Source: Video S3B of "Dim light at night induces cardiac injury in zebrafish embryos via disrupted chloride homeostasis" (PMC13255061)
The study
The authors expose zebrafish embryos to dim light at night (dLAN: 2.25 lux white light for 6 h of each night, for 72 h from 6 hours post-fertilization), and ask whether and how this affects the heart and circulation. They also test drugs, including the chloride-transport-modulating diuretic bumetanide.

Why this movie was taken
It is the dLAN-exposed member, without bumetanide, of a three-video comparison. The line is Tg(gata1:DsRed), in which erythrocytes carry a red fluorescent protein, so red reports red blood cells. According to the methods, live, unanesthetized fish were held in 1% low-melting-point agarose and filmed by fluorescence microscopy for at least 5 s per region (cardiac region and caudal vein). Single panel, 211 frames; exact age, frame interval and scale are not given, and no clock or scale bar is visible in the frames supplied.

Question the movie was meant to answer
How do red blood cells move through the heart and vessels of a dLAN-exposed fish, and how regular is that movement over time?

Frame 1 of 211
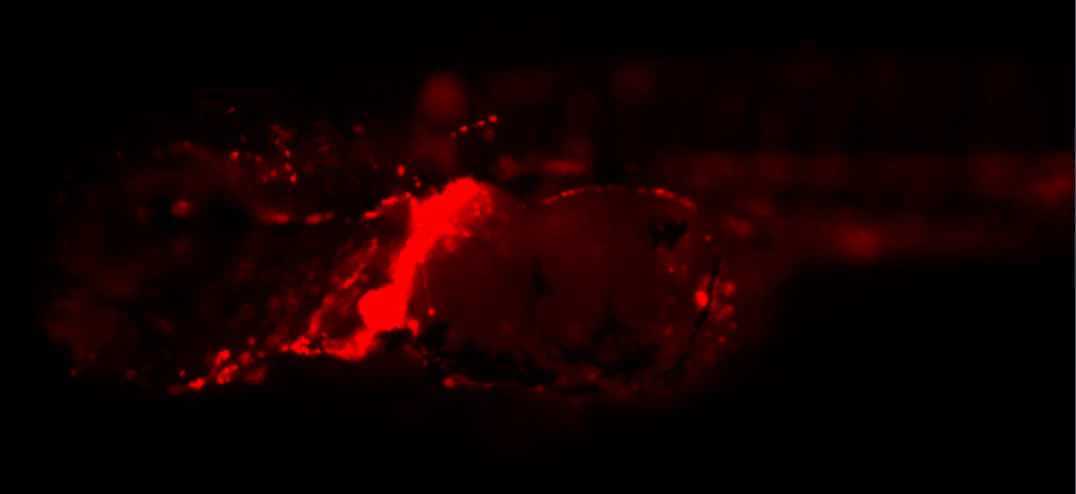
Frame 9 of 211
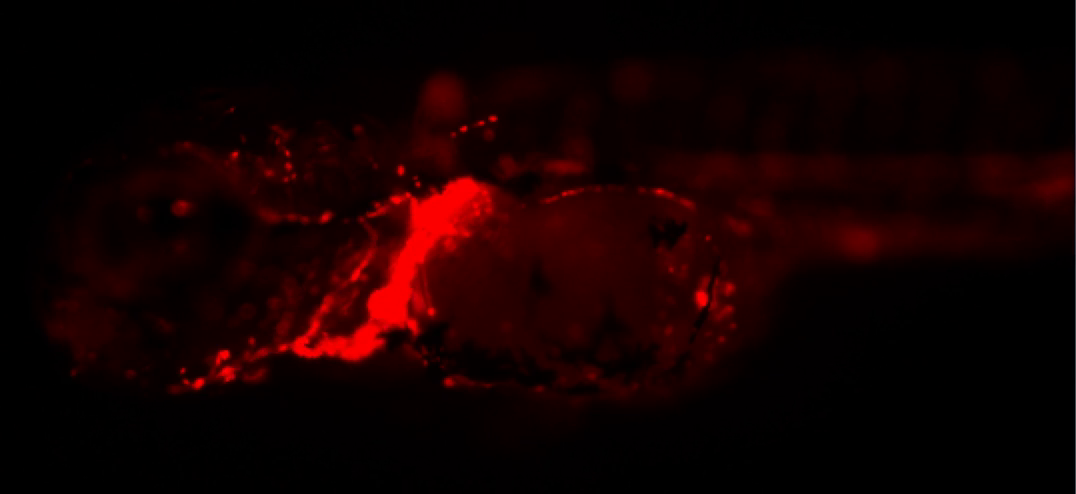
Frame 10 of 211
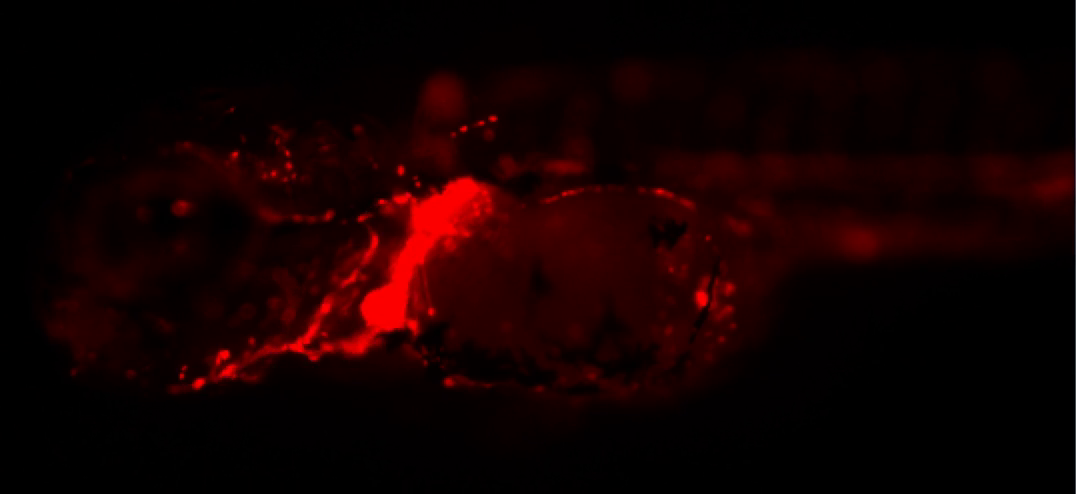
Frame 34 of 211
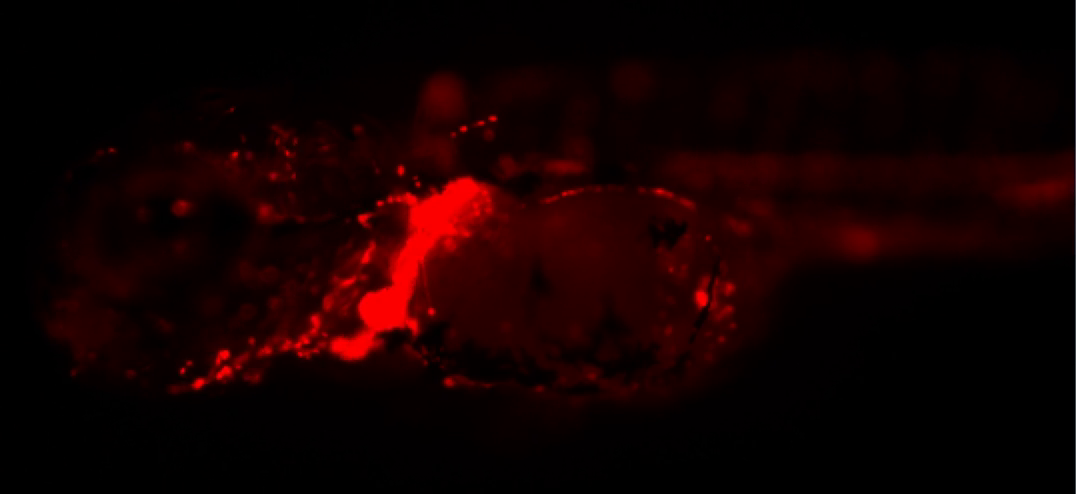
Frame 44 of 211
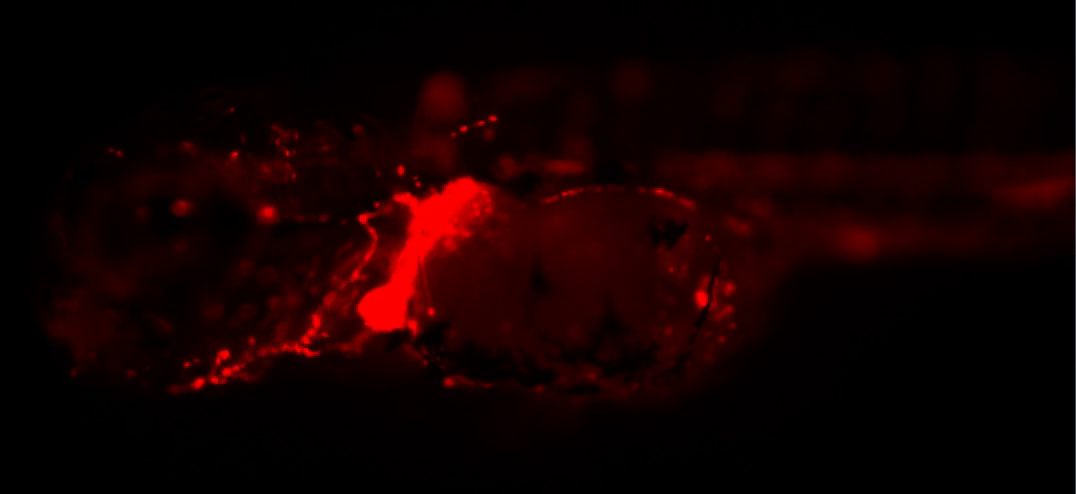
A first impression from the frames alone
Slow, nearly regular whole-heart rhythm with a disproportionately long diastole. Seen: seven ejections about 29-31 frames apart, each preceded by an atrial contraction. Ventricular emptying takes about six frames, and most of the cycle is rest with a distended atrium. The notes give cycles of about 10 frames (probable control) and 11 (bumetanide) for the companion videos, so this heart may be about three times slower. Known: slowing a heart lengthens mainly diastole, whereas slowed playback stretches every phase equally. Inference: the small systolic fraction and the pause with near-still arch flow suggest true bradycardia rather than only a different frame rate. Both chambers rest together, so the fault, if real, lies in the pacemaker or its output rather than in atrioventricular conduction. Dim light is only one possible cause; temperature, mounting, hypoxia, age or one sick fish could do the same.

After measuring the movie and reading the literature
One sick fish's heart appears to beat slowly
In one light-exposed zebrafish the two heart chambers contract in the right order but wait, counted in film frames, three to four times longer between beats than in the five companion films, one of which shows another light-exposed fish.

The tests that would settle this could not be run: there are no timestamps, no recorded imaging temperature and no electrical or calcium signal. The one available replication of a dim-light effect came out against it.

What is seen: in this one larva the atrium contracts, the ventricle fills sharply, then empties, 7 of 7 times in 211 frames. The interval is 30.2 frames with 3% scatter. The atrium is contracted for under five frames and distended for about 25. The ventricle is not resting in the pause; it regains about half its red signal before the atrium contracts. Arch flow nearly stops late in each cycle.

Five companion films have periods of 7.3 to 11.1 frames. So 1 of 6 films is slow, and 1 of the 2 showing dim-light fish without drug.

Is it slow in real time? The evidence is mixed. The atrial contraction is only 1.2-1.9 times the shortest phase in the controls, while the cycle is three to four times longer. The repeated-frame fraction matches the first pair of films. Against this, the ventricular high phase is stretched 2.1-4.3 times, close to the cycle ratio, companion hearts were not separated into chambers, and this file's repeat pattern differs from its own S3 partners. At about 30 frames per second, suggested by the roughly 7 s axes of Fig. S7, the rate would be about 60 per minute; published normal rates are 136-172 at 22 °C and 276 at 28 °C. But the irregular Fig. S7 trace does not reproduce this regular beat, so it is a weak clock. I put genuine bradycardia at about 75%.

Cause is untested. Atrioventricular block is excluded in these beats. A fault at or before the atrium is a fair inference, but the sinus region is saturated. Dim light is poorly supported: the other dim-light fish's cycle is only about 12% longer than its control's, and the knockdown, though coarsely sampled, is not slow. This fish is also unmatched to its partners: bulky yolk, no inflated swim bladder, stretched heart, engorged veins. Slow beating with oedema, poor flow and long SV-BA distance is familiar from toxicology (search results only).

The paper reports stasis and sparse flow; I found no heart rate in what I read. The nearest paper opened, PMC2291041, gives normal rates only. What remains is a caution: flow activity mixes beat rate with stroke output, and this three-film comparison mixes treatment with apparent stage.

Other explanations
1. SLOWED PLAYBACK OR HIGHER FRAME RATE (about 20-25%).
For: no clock; S3A and S3C were sampled differently (51-56% repeats against 19.5%); the ventricular high phase is stretched about as much as the cycle.
Against: the atrial phase is stretched only 1.2-1.9 times (indirect comparison), and the repeat pattern matches S1A/S1B. Footage acquired faster and re-timed could mimic that pattern.

2. dLAN OR zclca1 LOSS DIRECTLY SLOWS THE PACEMAKER (about 5-7%).
For: this is the dLAN fish; S3C with bumetanide is fast.
Against: 1 of 2 dLAN movies only; S1B's period is about 12% longer than its control; knockdown not slow (0 of 1, coarse sampling); S3A/S3C look more advanced in stage.

3. ATRIOVENTRICULAR BLOCK (below 3%).
Against: 7 atrial contractions, 7 ejections, no extra atrial dip.

4. SINOATRIAL EXIT BLOCK, about 3:1 (about 5%).
For: cycle about 3.1 times S3A, low scatter.
Against: no small deflections in folded sinus edge signals, but saturation makes this a weak test and I had no positive control for it.

5. COOLING, HYPOXIA IN AGAROSE, OR A DYING FISH (part of the best explanation).
For: rate falls steeply with cooling; imaging temperature not found in the Methods read.
Against: room temperature alone gives about 136-172/min in that study. Hypoxia untested.

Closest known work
NEAREST OPENED
- PMC13255061 (opened, source). Same: poor flow in dLAN fish. Differs: no heart rate or phase timing found.
- PMC2291041 (opened as passages). Normal ventricular systole, diastole and rate by age and temperature, unanaesthetised in agar. It supplies reference rates; no light exposure or oedema.

SEARCH RESULTS ONLY, NOT OPENED
- PMC9231182 and PMC8633111: toxicants giving pericardial oedema, decreased heart rate, slow flow and longer SV-BA distance together. Same combined phenotype, different cause.
- PMC11437115: dLAN dampens day-night heart-rate rhythm in mice.
- PMC6658701: white LED light inhibits zebrafish development. The attempt to open it failed because calls ran out.

LEFT AS NEW
Only that a single published dLAN film shows slow 1:1 beating with a long atrial pause. This is a case of a known kind.

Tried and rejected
- Pure playback slowing: disfavoured by the atrial phase and repeat pattern, but not excluded, because the ventricular high phase stretches 2.1-4.3 times.
- Repeated frames as the cause of the pauses: repeats are about 20% and scattered.
- Hidden atrial beats in the pause: none found; sinus part limited by saturation.
- Generality across dLAN fish: not seen in S1B.
- A check failed (indexing error), redone in a check. Pixel-wise phase widths in a check mixed chambers. Opposite-phase groups for main and S2B in a check were unreliable.
- S2B period is weak: 66% repeats, so aliasing is possible; its two measures were 8.38 and 8.89.
- My earlier claim that phases were "stretched 1.2-1.9 times" held only for the atrium and is narrowed here.
- Planned search on CLCA1 and heart rate was not run because calls ran out.

